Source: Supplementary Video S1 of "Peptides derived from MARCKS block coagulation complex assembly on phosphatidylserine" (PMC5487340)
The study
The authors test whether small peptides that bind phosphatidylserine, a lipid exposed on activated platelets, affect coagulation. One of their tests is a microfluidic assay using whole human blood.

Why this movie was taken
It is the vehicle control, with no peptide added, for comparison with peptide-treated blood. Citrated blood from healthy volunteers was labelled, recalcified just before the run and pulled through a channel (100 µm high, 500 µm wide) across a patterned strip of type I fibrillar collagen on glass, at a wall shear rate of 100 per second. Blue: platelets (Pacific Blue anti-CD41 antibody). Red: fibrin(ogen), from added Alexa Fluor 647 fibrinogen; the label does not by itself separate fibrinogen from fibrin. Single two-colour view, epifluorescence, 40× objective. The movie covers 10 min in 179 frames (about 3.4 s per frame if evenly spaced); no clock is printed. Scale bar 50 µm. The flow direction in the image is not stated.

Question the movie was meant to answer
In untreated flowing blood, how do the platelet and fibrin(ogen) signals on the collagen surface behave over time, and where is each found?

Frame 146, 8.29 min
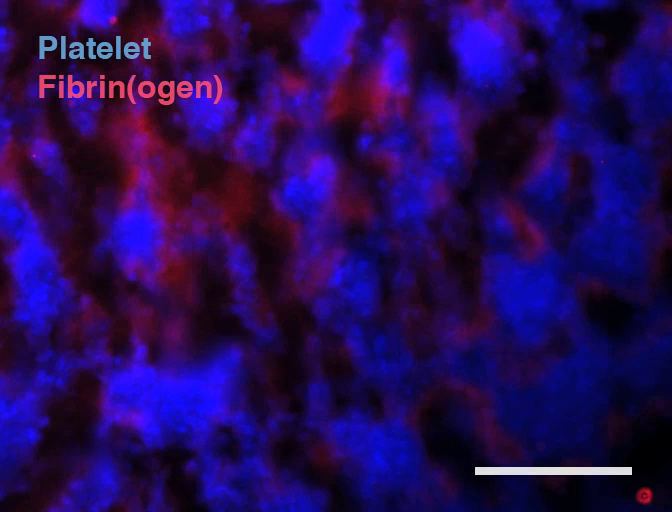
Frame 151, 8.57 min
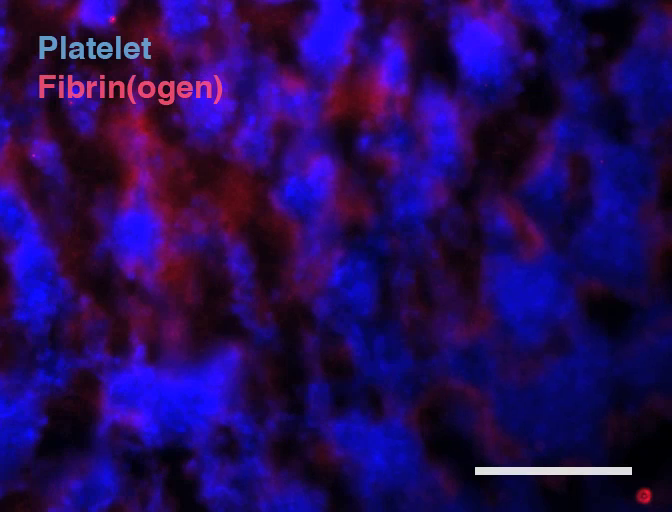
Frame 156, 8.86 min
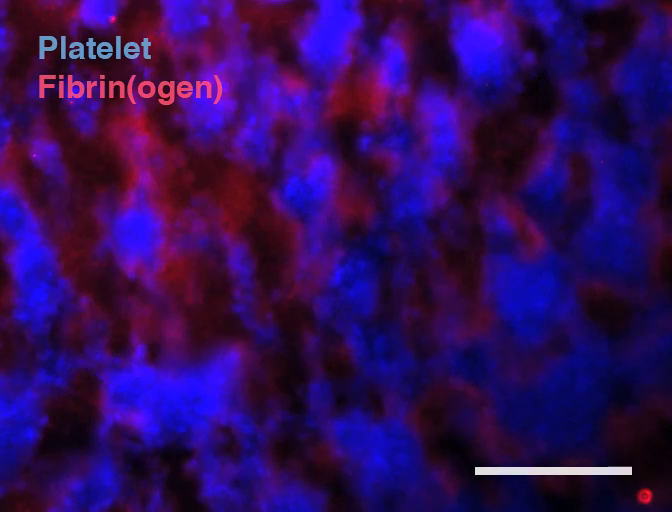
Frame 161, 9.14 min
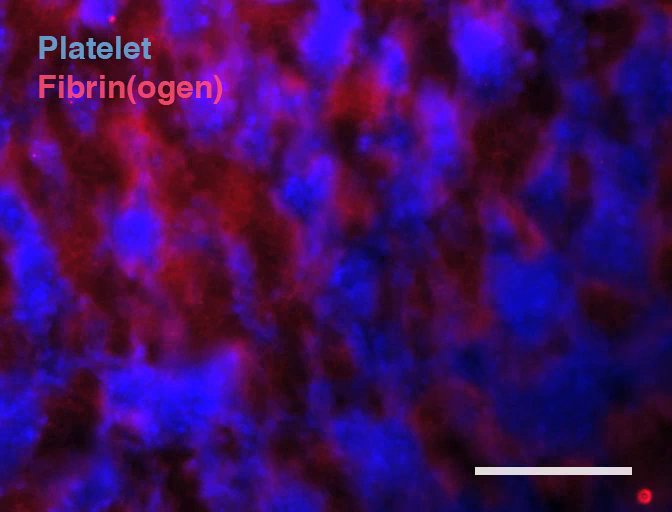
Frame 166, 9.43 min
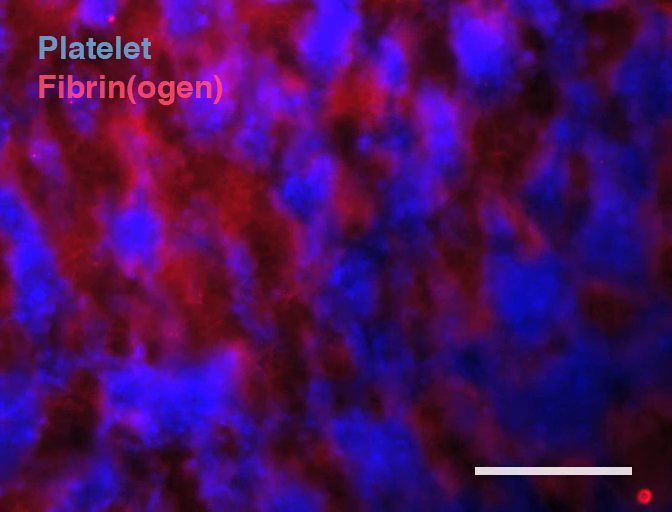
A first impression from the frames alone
Platelet exchange stops in one step, losses as well as gains, as fibrin(ogen) spreads into the gaps. Frames: single platelets come and go until about 8.0 min. From the 8.29 min image onward almost none are added or lost, and aggregate outlines stay fixed to 10 min. Established knowledge: fibrin can anchor platelets and can limit further thrombus growth. Inference: lower platelet supply alone would stop gains but should leave some losses, so a simultaneous stop suggests physical trapping, covering of adhesive surfaces, or a local fall in flow. The visible fibrin(ogen) was still modest at the stop, so a thin layer may be enough.

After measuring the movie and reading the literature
Platelet traffic freezes as the clot protein spreads
In one control recording of clotting human blood, new platelets stopped landing across the view near 8 minutes and attached ones soon stopped shifting, tending to settle earlier where the clot-protein signal was stronger; whether this protein locked them or blood flow failed was not tested.

The tests that would settle the cause are missing: no flow tracer, no block of fibrin polymerisation, and only one vehicle movie. What follows describes one field.

The observation is largely real. New images come only every 17 s or so. Between them 16-38 new platelet-sized spots appeared up to f140 (7.9 min); in all eight later steps together there were 3. This held under five detection settings, planted platelets were still found late, and blurred, hazed early frames still showed arrivals. The largest fall in shifting of attached platelets came one image later, at f150: fine-scale change dropped threefold while texture remained, and relative motion nearly halved. Independent key images rule out a compression freeze.

Two parts were overstated. It was not one step: the decline began near 7.4 min, and of 77 active tiles 24 had already settled by f145, 34 did so at f150 and 19 later. And detachments were already rare, 1-3 per step before the stop, so a simultaneous end of losses is not shown; most apparent losses were shifts.

The cause is open. Field-wide failure of near-wall flow is supported by arrivals ending everywhere at once, in areas of high and low red alike, and by a drop whose size does not follow local red (rho -0.07, 72 tiles). Local anchoring or covering by fibrin is supported by redder tiles settling earlier (rho -0.38, 77 tiles, neighbours not independent) and by red that keeps rising after the stop. At f140 births leaned, not significantly, towards less red areas, while at f135 they leaned the other way. I put flow arrest at about 45% and trapping or covering under continued flow at about 42%; both may act together.

The peptide movie, with little red, shows no sustained stop, but it has fewer arrivals and occasional zero steps, and one movie is a thin control. The paper does not report the freeze. Its mean vehicle platelet area (n = 6) rises to about 600 s in Fig 3B and S5, which speaks against a general arrest. Known work covers fibrin caps limiting growth (PMC3681659) and fibrin occluding channels at this shear (PMC3827262), while PMC6064720 reports continuous platelet accumulation on collagen with later fibrin. What remains new is a timing detail in one run. Beads, repeat vehicle runs and GPRP would decide.

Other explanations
1. Fibrin traps platelets and covers adhesive sites while blood still flows above (about 42%). For: redder tiles settle earlier; the stop coincides with the steepest red rise and red keeps rising; S2 with little red has no sustained stop; a fibrin cap shielding thrombi is proposed (PMC3681659). Against: arrivals end everywhere at once, including in areas of low red; redder areas still gained platelets to f135; the size of the drop does not follow local red. A thin, dim or out-of-focus sheet over the whole view could escape these tests.
2. Pump, inlet or bubble failure unrelated to fibrin (about 10%). For: abrupt, field-wide end of arrivals. Against: gradual decline beforehand, coincidence with fibrin, no jump beyond the stage jitter seen in both movies.
3. Display, codec or focus artefact (about 3%). Against: key-image pairs, planted platelets, blur/haze control, no drop in S2 at that file position.
4. Supply or site exhaustion alone: would not predict the end of shifting; CD41 area was already 0.78 at f140, so it may contribute to fewer arrivals.

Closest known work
Nearest: PMC3681659 (passages opened): a fibrin cap limits thrombus growth by keeping resting platelets from thrombin. Same: growth ends with fibrin. Differs: in vivo and model; passages read do not describe image-by-image arrivals and shifts.
PMC3827262 (passages): same shear, fibrin occludes the channel at high tissue factor. Differs: tissue factor present.
PMC8745329 (passages): with tissue factor, thrombi typically resist dismantling by tirofiban, attributed to fibrin. Differs: drug challenge at 1000 per s.
PMC6064720 (passages): low-CTI blood on collagen accumulates platelets continuously with fibrin from about 300 s; speaks against fibrin onset alone stopping arrivals.
PMC7368055 and PMC12938410 (passages): no matching arrest found there.
Left as new: only the order and timing in one field, arrivals ending about one image before the main drop in shifting.

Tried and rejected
Codec freeze, blur or haze, threshold choice, saturation (excluded) and stage drift (registered) were tested and do not explain the end of arrivals. First S2 mask included a static label; redone. My first reading, 'freeze independent of local red', was narrowed: the size of the drop is independent, but its timing is earlier in redder tiles. Not informative: streak anisotropy as a flow gauge, spots present in one image only (0-4 per step before, 0 after; also nearly absent in S2), red-cell shadows, recoil.

